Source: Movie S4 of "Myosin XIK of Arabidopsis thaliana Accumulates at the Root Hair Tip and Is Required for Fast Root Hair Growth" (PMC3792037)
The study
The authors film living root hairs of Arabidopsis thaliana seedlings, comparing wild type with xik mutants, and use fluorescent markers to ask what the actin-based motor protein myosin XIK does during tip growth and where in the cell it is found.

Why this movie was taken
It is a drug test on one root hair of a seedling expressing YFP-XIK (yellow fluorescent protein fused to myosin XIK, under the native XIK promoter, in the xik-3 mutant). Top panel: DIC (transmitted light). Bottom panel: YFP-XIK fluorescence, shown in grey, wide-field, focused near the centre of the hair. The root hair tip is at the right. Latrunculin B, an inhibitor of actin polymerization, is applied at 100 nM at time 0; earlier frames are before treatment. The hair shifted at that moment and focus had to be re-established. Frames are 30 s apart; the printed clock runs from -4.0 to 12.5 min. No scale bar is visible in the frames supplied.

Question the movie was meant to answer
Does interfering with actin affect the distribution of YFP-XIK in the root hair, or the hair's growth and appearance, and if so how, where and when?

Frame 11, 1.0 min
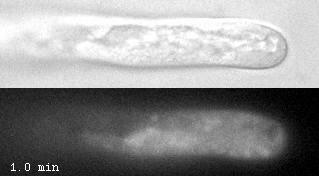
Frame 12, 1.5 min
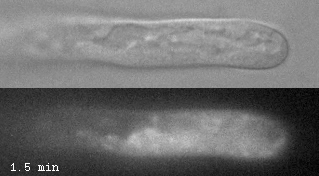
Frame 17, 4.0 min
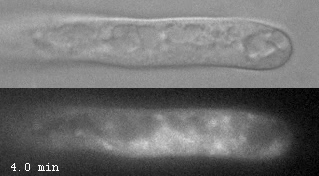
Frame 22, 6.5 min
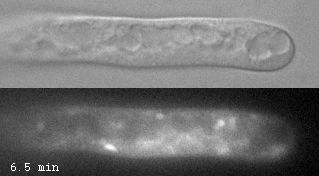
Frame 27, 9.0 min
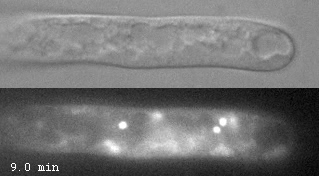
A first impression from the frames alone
Coherent tipward creep survives the arrest of streaming, outpaces the dome, and stops about when growth stops. Frames: after bulk streaming has largely stopped, the two subapical spots keep moving tipward in small, similar steps from 2.5 to about 6.5 min. By eye they cover about two to three times the distance the dome advances in that time. The rear spot gains slightly on the front one, and the mid-shank spot on the same flank barely moves. From about 7 min the forward creep is replaced by small back-and-forth shifts, close to when growth ends. Inference: the subapical cytoplasm is still carried or stretched forward, either by slow myosin work on residual actin or passively as rounding vacuole lobes and the last wall expansion displace cytoplasm. The notes treat this as minor creep, but the matching stop suggests a link with the remaining growth.

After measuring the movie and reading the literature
Root hair contents creep forward after actin drug
In one root hair slowed by a low dose of an actin drug, the material behind the tip, not only the bright myosin spots, slid slowly toward the tip two to four times faster than the tip grew, and in a second drugged hair a similar slide went on in the shank after the tip had stopped.

The decisive tests of cause (myosin inhibitor, tonoplast marker, vehicle control, more hairs) are not available, so this report establishes a movement, not a mechanism, in two hairs.

When latrunculin B stops ordinary streaming in the S4 hair, its contents do not freeze. Two of two XIK spots behind the dome slide tipward between 2.5 and 6.5 min, by 15.5 and 10.1 px, while the dome advances 3-4 px and a mid-shank spot 1.7 px. Drift does not explain it: with wall motion subtracted, 10 of 10 interior bins still move tipward, and the six subapical bins go 1.7-2.6 px/min against 0.78 for the tip.

The description needs three changes. The spots are not special, since unlabelled granules creep too. The motion is not rigid: the spots draw a third closer, so cytoplasm is packed behind the dome vacuole. And it decelerates rather than marching steadily.

The shared stop is half right. Both spots break at 5.25-5.75 min, with growth slowing at 5.25 min by transmitted light but 7.75 min by fluorescence. Afterwards the spots' zone really is still (0 of 4 bins creeping), and only 3 of 10 bins, all in the shank, keep moving. In this hair alone, a link with growth cannot be dismissed.

The second hair, Movie S5 with actin labelled, argues against a strict link. After its tip has halted, 10 of 10 bins in the shank and adjoining subapex remain tipward, 8 clearly so, with actin bins at 0.9-3.1 px/min. Some measurements go the other way: the zone nearest the tip does not creep (0 of 2 bins), transmitted-light motion just behind it fades to 0.33 px/min, and early actin bins show no consistent direction.

The best reading is slow creep of subapical and shank contents as a body, with XIK spots as passengers. Residual actomyosin on surviving cables and passive settling of vacuole lobes remain about equally plausible; tip growth alone is too slow.

The source paper reports arrest, vacuole entry, aggregates and lasting cables. Its Fig 6D-E kymographs contain slanting streaks that the text and legend do not discuss. The nearest work opened, PMC2694364, found residual directed mitochondrial movement in low latrunculin, about forty times faster and for single organelles. What remains new is slow bulk creep compared with tip growth, found in no open abstract searched. It is a modest observation.

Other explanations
1. Carried by the last tip growth. For: in S4 both spots and the DIC apex slow at about the same time, and the spots' zone is then still. Against: speeds exceed the dome; S5 x245-290 DIC runs at 2.06 px/min while its tip, wall-subtracted, is at -0.35, and S5 shank creeps through f40. As sole cause 0.15; as a contributor in S4 not excluded.
2. Passive settling of vacuole lobes and cytoplasm after the abrupt reorganisation at 0-2 min. For: rounded vacuoles fill the dome; S4 decelerates, exponential tau about 3 min, though a broken line fits better (rear residual 17.6 v 29.3). Against: S5 shank actin does not clearly decay for over 6 min. 0.4; not separable here from residual actomyosin.
3. Drift or focus. For: the hair was moved at time 0; wall strips disagree by up to about 0.7 px/min. Against: 10 of 10 bins remain positive after wall subtraction at f14-23. Main effect below 0.05; weak late S4 creep could be affected.
4. Spots walking individually on XIK. Against: unlabelled granules move alike and much slower than streaming. 0.05.
5. Merging or newly brightening spots. For: a second spot appears near x 217 at f23-24 as the rear track stops, so part of the apparent stop may be this. Against: continuous tracks f12-22.

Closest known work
Nearest opened: PMC2694364, Arabidopsis root hairs in 10 nM LatB: most mitochondria immobile within 2 min, residual vectorial movement 0.41 um/s, thick cables remain. Same: residual directed motion while cables survive. Left as new: slow (about 0.6 um/min, some 40-fold slower) bulk creep of granules, XIK spots and actin bundles, compared with tip growth.
PMC3792037 (source, opened): same movies; arrest, vacuole entry, aggregates, lasting cables; creep plotted as streaks but not described.
PMC2923527 (opened): 500 nM LatB, mitochondrial distribution not obviously changed after 10 min; static counts, higher dose.
PMC13680970 (opened): direct versus indirect or hydrodynamic organelle movement in leaf cells; no tip growth.
PMC10346980 (abstract only): residual wobbling of lipid droplets in LatB-treated pollen tubes.

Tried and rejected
First apex detector jittered, replaced by a parabola fit. Tip-strip matching to a fixed reference kept rising after f23 with falling correlation. Whole-contour wall registration mixed bulging with shift. Single-patch tracks were scattered, some backward in S5. First S5 apex trackers failed late, replaced by tip-strip correlation. My earlier S5 figure of 2-4 px/min for actin was not wall-subtracted; corrected to 0.9-3.1. My earlier statement that S4 mid-shank creep clearly continues was weakened: 3 of 10 bins. Step correlations of spots with apex (0.5, 0.57) are compatible with coupling but also with shared deceleration. Pre-drug creep could not be measured: streaming decorrelates parts of S4 in one frame (0.29-0.42 in two zones). Searches cover open titles and abstracts only.

